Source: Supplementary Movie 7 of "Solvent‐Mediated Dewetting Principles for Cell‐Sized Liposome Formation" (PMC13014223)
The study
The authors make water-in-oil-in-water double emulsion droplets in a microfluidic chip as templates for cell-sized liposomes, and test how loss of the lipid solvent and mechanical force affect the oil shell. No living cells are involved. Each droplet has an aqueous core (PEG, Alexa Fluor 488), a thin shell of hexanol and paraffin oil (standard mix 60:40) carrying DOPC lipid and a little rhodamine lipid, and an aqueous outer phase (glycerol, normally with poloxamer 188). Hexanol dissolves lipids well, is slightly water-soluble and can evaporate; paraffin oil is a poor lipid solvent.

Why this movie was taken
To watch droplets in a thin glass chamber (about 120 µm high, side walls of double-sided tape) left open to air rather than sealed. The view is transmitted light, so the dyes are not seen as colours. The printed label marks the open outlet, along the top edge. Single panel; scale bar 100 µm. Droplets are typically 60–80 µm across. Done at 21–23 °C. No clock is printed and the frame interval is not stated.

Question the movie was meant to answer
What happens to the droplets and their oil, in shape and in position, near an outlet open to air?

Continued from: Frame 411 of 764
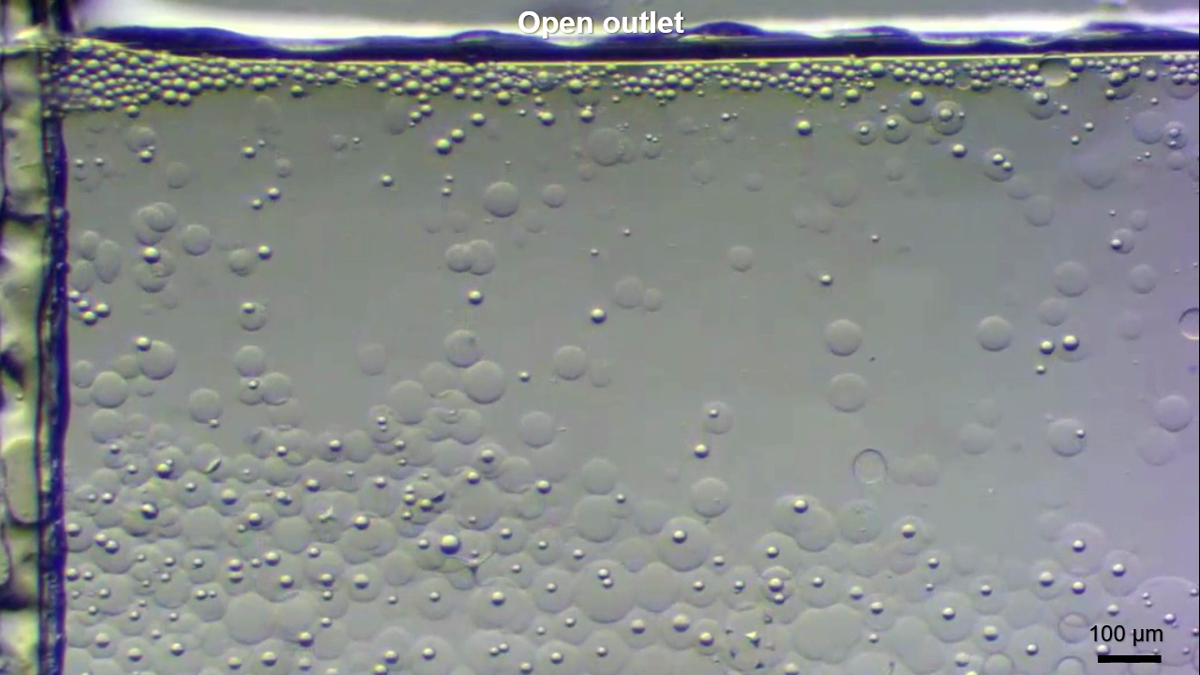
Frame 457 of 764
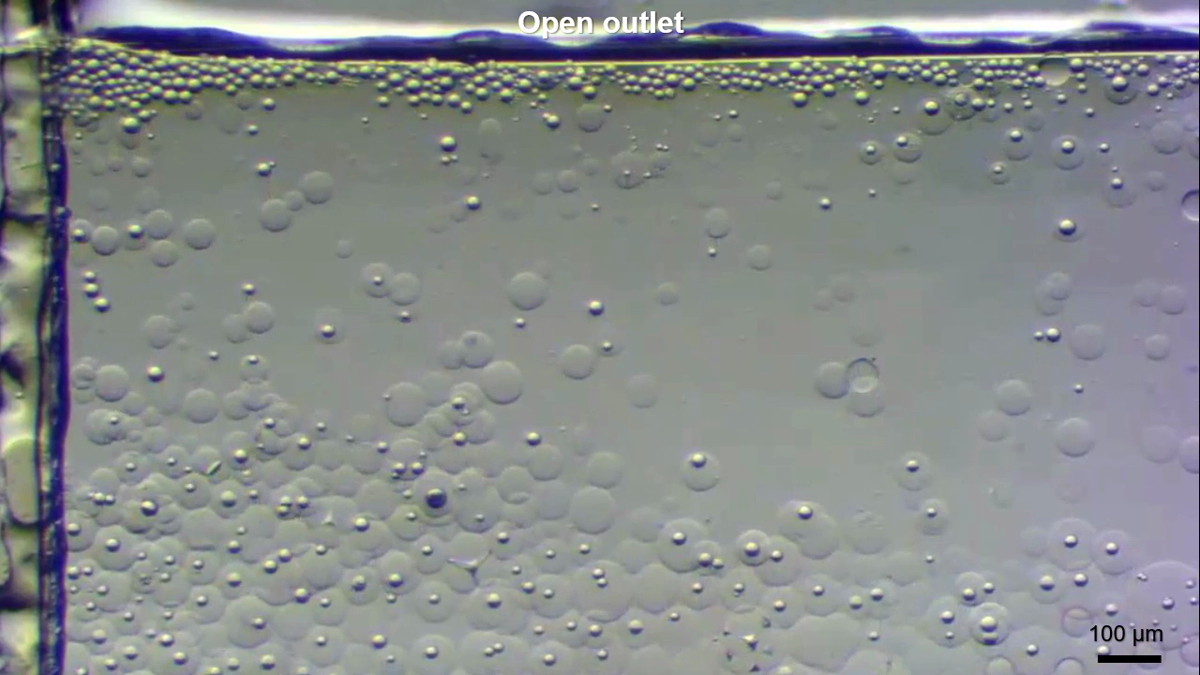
The recirculation keeps drawing oil out of the crowd while returning some bare cores. In the tape-wall half, a bead touching a large core runs about 185 µm outward and leaves it behind, whereas a core–bead pair leaves the crowd and travels some 225 µm together, as attachment would predict. This pair and a nearby bead take larger steps once clear of the crowd, probably because packed cores slow the flow there. About two-thirds through, many objects leap three to five ordinary steps at once, again suggesting skipped time.

My sorting by visible oil cargo now looks too simple. A beadless, sharp-rimmed droplet in the far half, possibly still wrapped in oil, moves about 145 µm outward past a returning core, while two core–bead pairs near the meniscus drift back about 35 µm.

In the crowd, the largest bead creeps some 75 µm over nearly stationary cores and turns dark-centred without clear shrinkage, probably a change in height rather than composition.

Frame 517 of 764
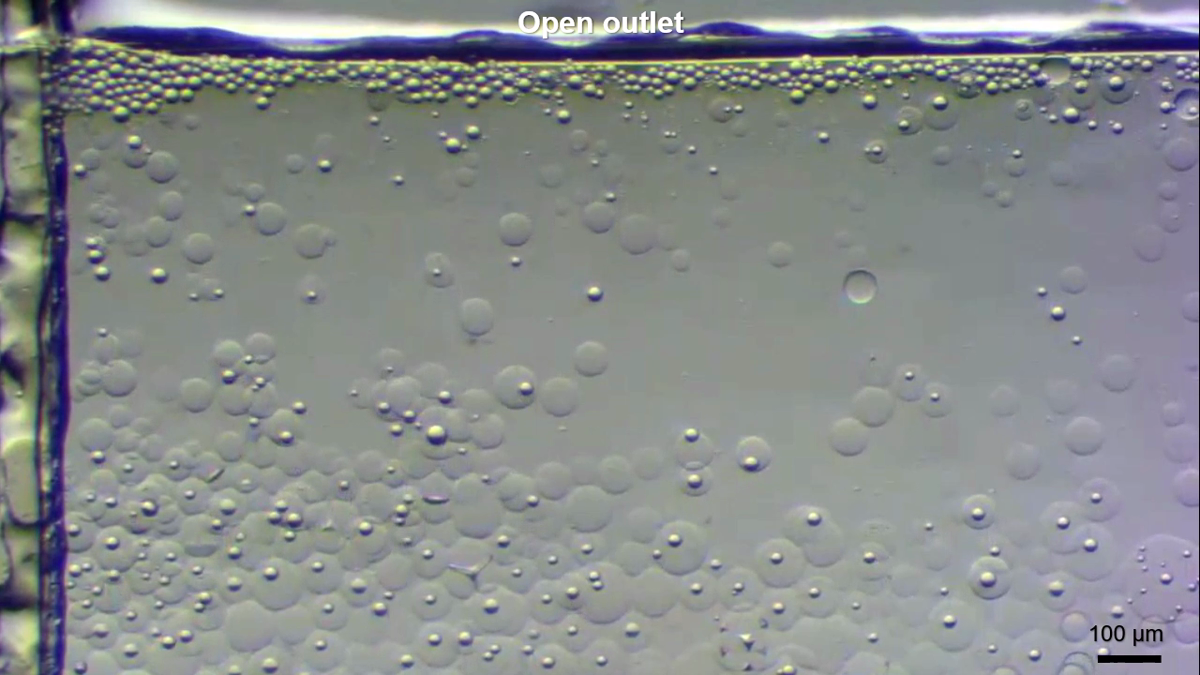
The recirculation runs steadily through this interval, still lifting oil-bearing cores out of the crowd. In the tape-wall half, a core–bead pair travels about 230 µm toward the meniscus, its pace nearly doubling once it clears the packed cores, which again suggests that crowding slows the flow. Another pair leaves the crowd's edge toward the far half and moves about 145 µm, while its oil-carrying neighbour stays nearly fixed. Visible oil therefore does not by itself guarantee outward transport; local contacts or height must also matter.

The crowd's largest bead creeps about 100 µm outward and turns bright-centred again. This reversal supports an optical cause, from height or overlap, over a change in composition. A thin lens is exposed where it lay, either previously hidden between cores or oil left behind.

The beadless, sharp-rimmed droplet keeps advancing, about 140 µm, while an adjacent core returns some 90 µm. Free beads along the tape wall remain close without fusing.

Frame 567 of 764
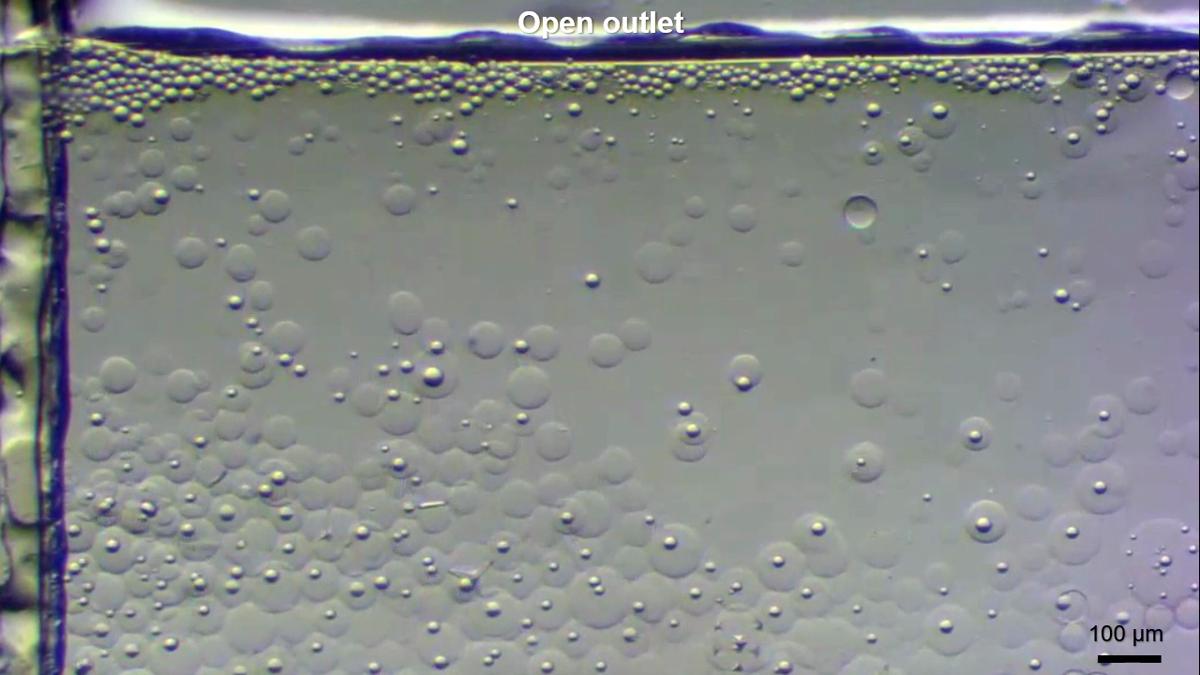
The recirculation still runs in both directions, and its counterstreams keep undoing contacts between oil and cores. In the tape-wall half, a core leaving the crowd travels about 145 µm outward, and a bead that touched its trailing side covers only about 115 µm, so a clear gap opens between them; any adhesion there was weak. Nearby, a small bead crosses a nearly stationary core from behind and leaves it, another purely transient overlap. Farther along, two beadless cores return about 185–200 µm toward the crowd.

In the far half, four core–bead pairs advance together by 85–130 µm, and those farther from the crowd generally go faster. This fits attached oil lifting its core into the outward stream, while nearby beadless cores drift back about 50–70 µm.

The sharp-rimmed droplet advances another 120 µm, and a similar one reaches the meniscus band. Such droplets probably retain buoyant oil. Beads cluster along the tape wall without fusing, and none clearly shrinks.

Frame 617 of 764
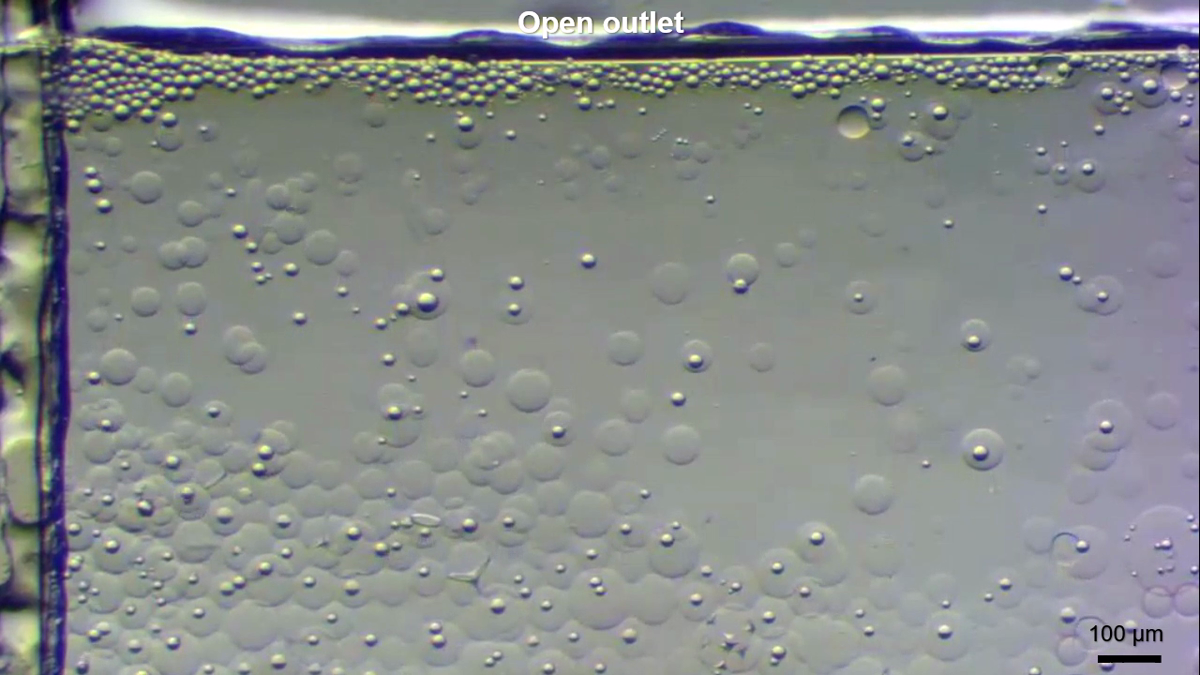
The recirculation continues at a steady pace and is still lifting oil-bearing cores outward, fastest where they are clear of the crowd. In the far half, one pair overtakes a nearly stationary free bead, covering about 120 µm and leaving a bare core that lay beneath it. Three other pairs advance roughly 110–160 µm, and two more cover about 190 and 260 µm; the fastest, a small core with a small bead, slips off one bare core and passes another that does not move. The core with the crowd's former largest bead travels about 120 µm. Staying together at such different speeds, and past resting neighbours, makes attachment likely for these.

Oil is not required for outward transport, however. Near the tape wall, one beadless core advances about 100 µm while another returns at least as far and ends beside it; others hardly move. Height in the counterflow, with buoyancy as one influence on it, fits this better than cargo alone.

The sharp-rimmed droplet advances another 145 µm and nears the meniscus band. In the crowd, the thin lens broadens and turns without rounding up, so my suggestion of leftover oil now looks weak: surface tension should round free liquid oil. A tilting flake or collapsed shell is likelier. No bead visibly fuses.

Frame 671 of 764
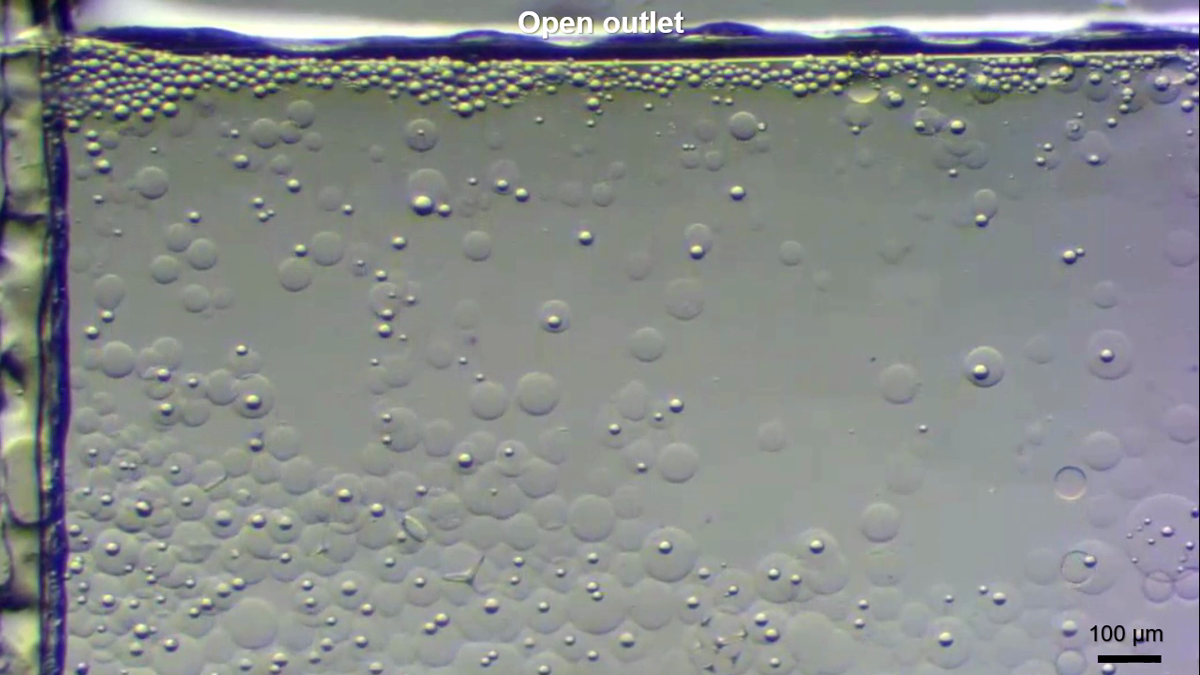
The outward stream is now carrying cores faster than the oil they bear. In the far half, a core runs about 225 µm toward the meniscus while the bead touching its trailing side covers only about 150 µm, so a clear gap opens. In three other pairs moving about 155–210 µm, including the one with the largest bead, the oil slides from mid-core to the trailing rim. Beads pressed to the ceiling by buoyancy would be slowed in this way, so attachment in the largest-bead pair is less certain than I said. The separated core keeps advancing without visible oil, so oil lift is not needed to hold it in that stream. Three pairs keep their beads central over about 115–175 µm, perhaps through stronger adhesion.

Beadless cores elsewhere return about 45–75 µm. The sharp-rimmed droplet reaches the meniscus band and stops there without visibly bursting, and another at the far side leaves a nearly stationary core behind. The thin lens turns again without rounding, further favouring a flake. No bead visibly fuses.

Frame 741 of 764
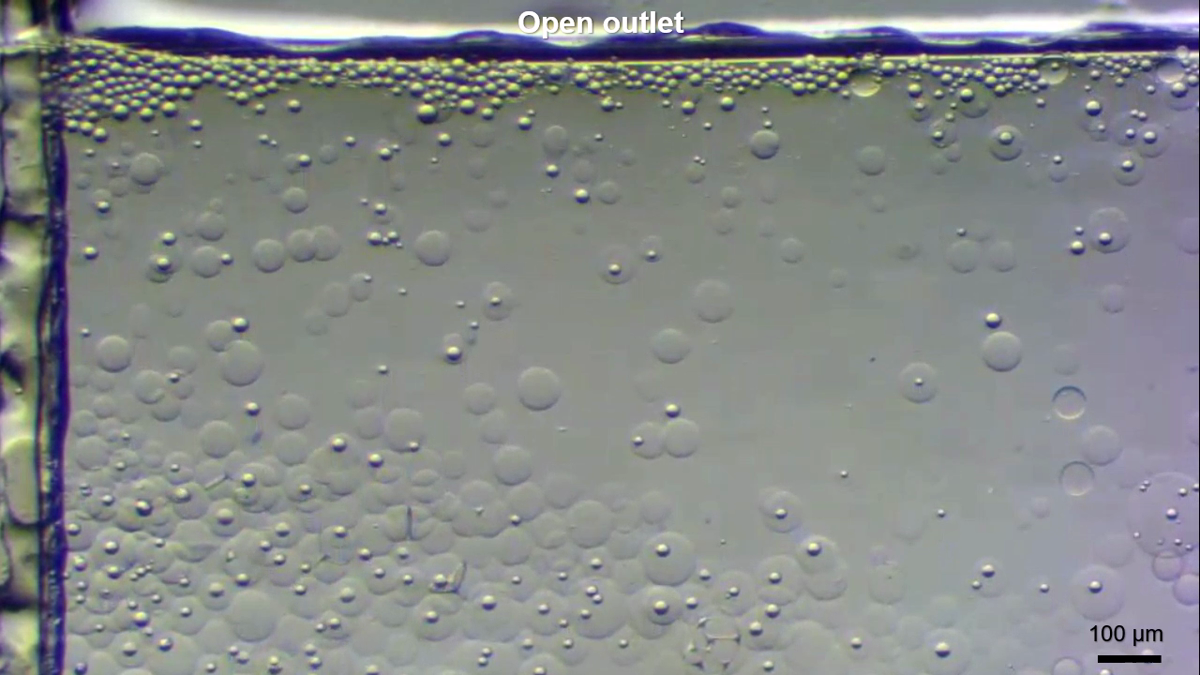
The counterflow is now parting oil from cores in a way that links oil loss to a change of stream. In the tape-wall half, a core and its central bead leave the crowd together; the core slows after about 70 µm, then drifts back roughly 15 µm while the bead continues to about 125 µm. A far-half pair parts similarly, although its bead later stalls. Losing buoyant oil probably lets a core sink toward the return flow, though unstacking at a turn in the circulation remains possible.

Parting does not always leave the core behind: one core advances about 280 µm and leads its formerly central bead, as ceiling drag predicts. A beadless core returns about 215 µm, slowing near the crowd.

The largest bead joins the meniscus band without fusing, and I cannot securely identify its core. Small beads also cluster without coalescing. Two sharp-rimmed droplets advance about 125–140 µm intact, while a thin crowd object turns edge-on, again suggesting a flake.

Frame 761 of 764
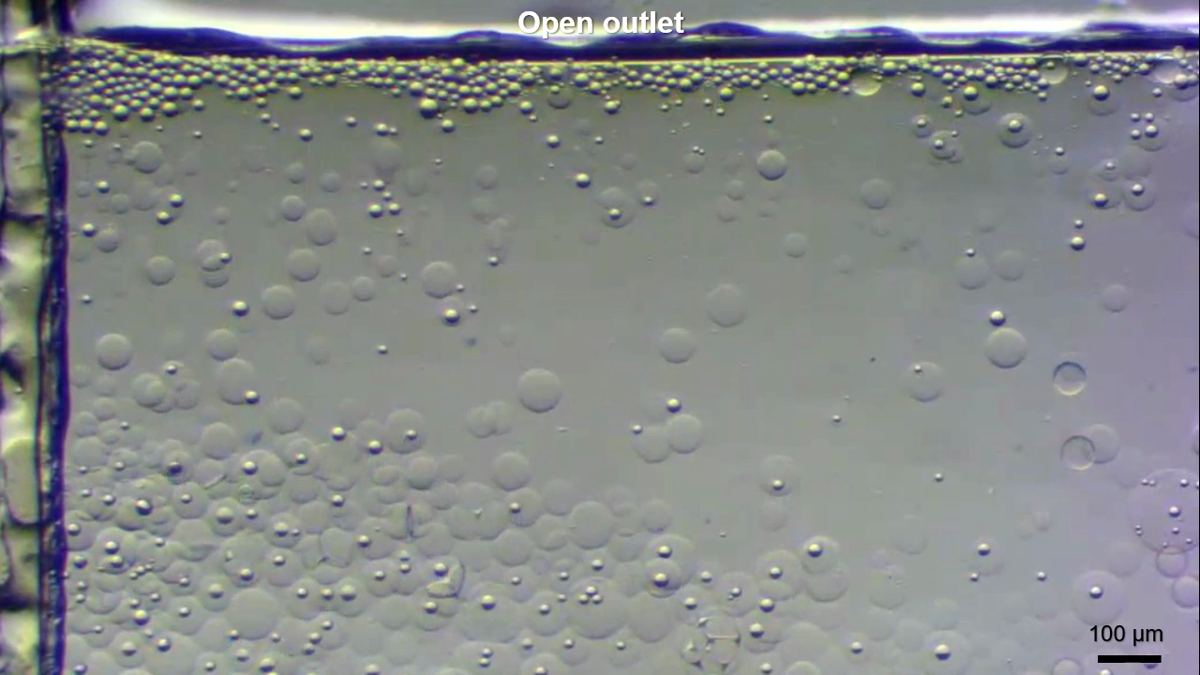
The recirculation persists near the movie's end, at a steady pace, and its shear shows within a single cluster. Three neighbouring beadless cores in the tape-wall half fan apart: one returns about 75 µm, the next 30 µm, and the third advances some 25 µm. Such graded speeds fit cores at different heights in one counterflow, so visible oil cargo is not needed to set their direction.

Close to them, a bead lying over a core moves about 70 µm outward while the core stays or drifts slightly back, so any attachment was weak or already lost. Elsewhere a returning core slides under an outgoing bead, a contact made by flow alone. In the far half, one core–bead pair still travels about 85 µm together.

The sharp-rimmed droplets advance about 40 µm intact. The meniscus band keeps its beads distinct, and the crowd's interior holds. Near the open outlet, then, already dewetted oil collects at the meniscus while many cores recirculate; I see no fusion or fresh dewetting here.

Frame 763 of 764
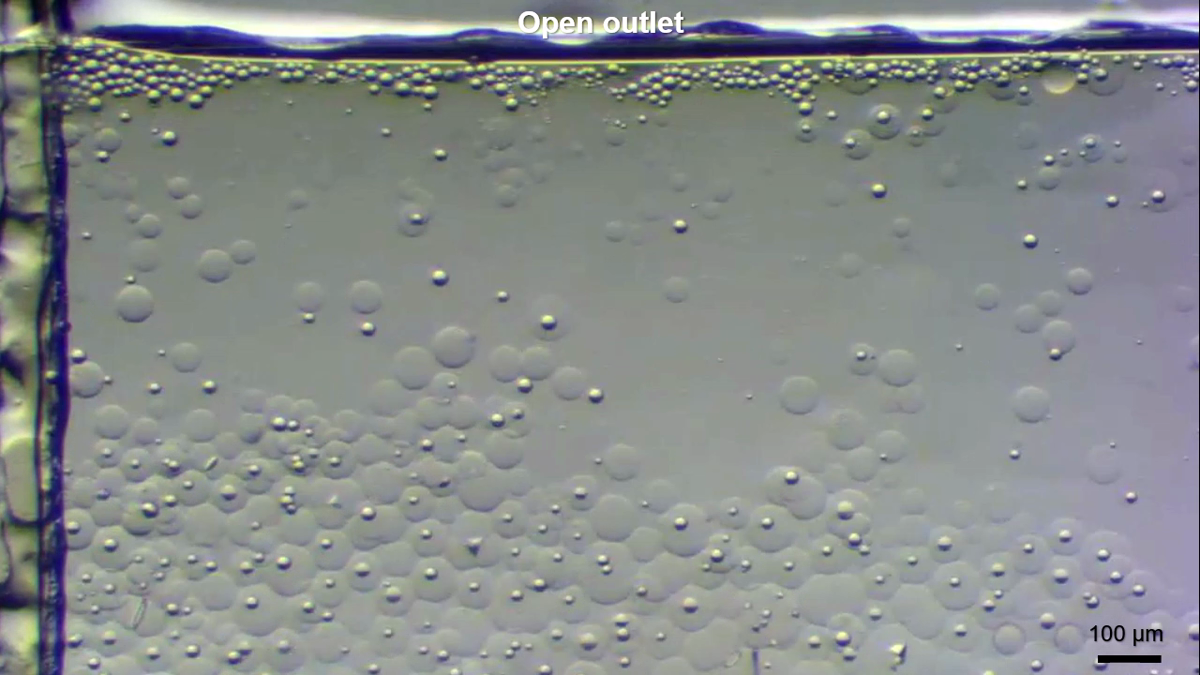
The droplets did not move from one of these arrangements to the other: the recording has jumped back to near its beginning. Across two frames almost every core and free bead changes place, even in the crowd's interior, while the chamber and meniscus stay in register. The new arrangement matches the one at frame 131, core by core, with most beads within about 5 µm of their places then, so it belongs just before that moment.

This frame therefore shows no return of oil from the meniscus and no healing of the crowd. Read in the right order, the earlier state has a patchier meniscus band, many beads central on packed cores, and two sharp-rimmed droplets still within the crowd. The state at frame 761 is the later one, with a thicker band and a looser crowd. Comparing the two supports net delivery of oil to the outlet, without large beads in the band that would signal fusion.

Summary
These droplets are dewetting liposome precursors. As hexanol leaves, the shell oil can no longer keep the lipid well dissolved. It gathers into a bead, and the lipid-coated interfaces adhere. By frame 107 this was largely done: faint aqueous cores carried beads or lay bare, and free beads already lined the meniscus.

From frame 131, a recirculating flow at the open outlet carried most free beads and many bead-bearing cores outward. Many bare cores drifted back, although some moved outward too. Crossing without collision (frames 257, 411) placed the streams at different heights. Cores and beads parted repeatedly (frames 131–173, 175–257, 411–741). The meniscus band thickened from patchy to nearly continuous by frame 617, while the crowd loosened.

Frames 107–129 are a held still, and frame 763 returns to just before frame 131, so neither shows rest or an outcome. Leaps near frames 175, 281, 301–305 and 443–449 suggest skipped time.

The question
Position is clear: oil collects at the open meniscus, beads travel outward and cores move both ways. Shape is partly answered. No intact shell was seen retracting into a bead, but oil left cores, and some cores stretched along the flow near the meniscus, one to nearly twice its width before rounding again (frames 225–279), while beads stayed round. A few sharp-rimmed droplets, shaded like undewetted double emulsions, crossed to the meniscus intact. Some partings may be unstacking. No bead clearly shrank or fused.

The opening title credits evaporation-driven counterflows with complete dewetting. Opposed streams fit, but this movie has no sealed chamber to compare. In the authors' gas-permeable chamber (Supplementary Movie 3), most cores still carry central beads at the end, so solvent loss alone need not detach the oil. Elsewhere, partly dewetted octanol droplets can stall for days, and spinning frees the oil under some conditions (PMC13102286). The driver is open: water loss alone drives Marangoni flow in shallow water–glycerol droplets (PMC9536018), but sinking glycerol-rich solution could also contribute. The title gives 20× speed; at an assumed 25–30 frames per second, the fastest pairs would move about 6–8 µm/s. Transmitted light cannot confirm that bare cores are bilayer-bounded liposomes.

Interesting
First, losing oil may switch a core between streams. In frames 671–741, one core slowed and turned back while its bead continued, although another separated core kept advancing. Confidence is moderate; confocal tracking of both dyes, with density-matched outer solution, would test it.

Second, beads pack at the meniscus and tape wall through frame 761 without visible fusion. Lipid or poloxamer coats probably block coalescence. I am confident of the persistence, less so of the cause; varying poloxamer and DOPC would separate them.

Third, stretching cores suggest slack, low-tension membranes, perhaps after water loss to a concentrating outer solution. Confidence is low to moderate, since overlap can mimic elongation; measuring shape against outer osmolarity would test it.

Fourth, thin objects in the crowd turn or broaden without rounding up (frames 517–741), unlike free liquid oil. They could be collapsed shells or lipid that came out of solution. Confidence is low; rhodamine fluorescence and polarised light would test it.

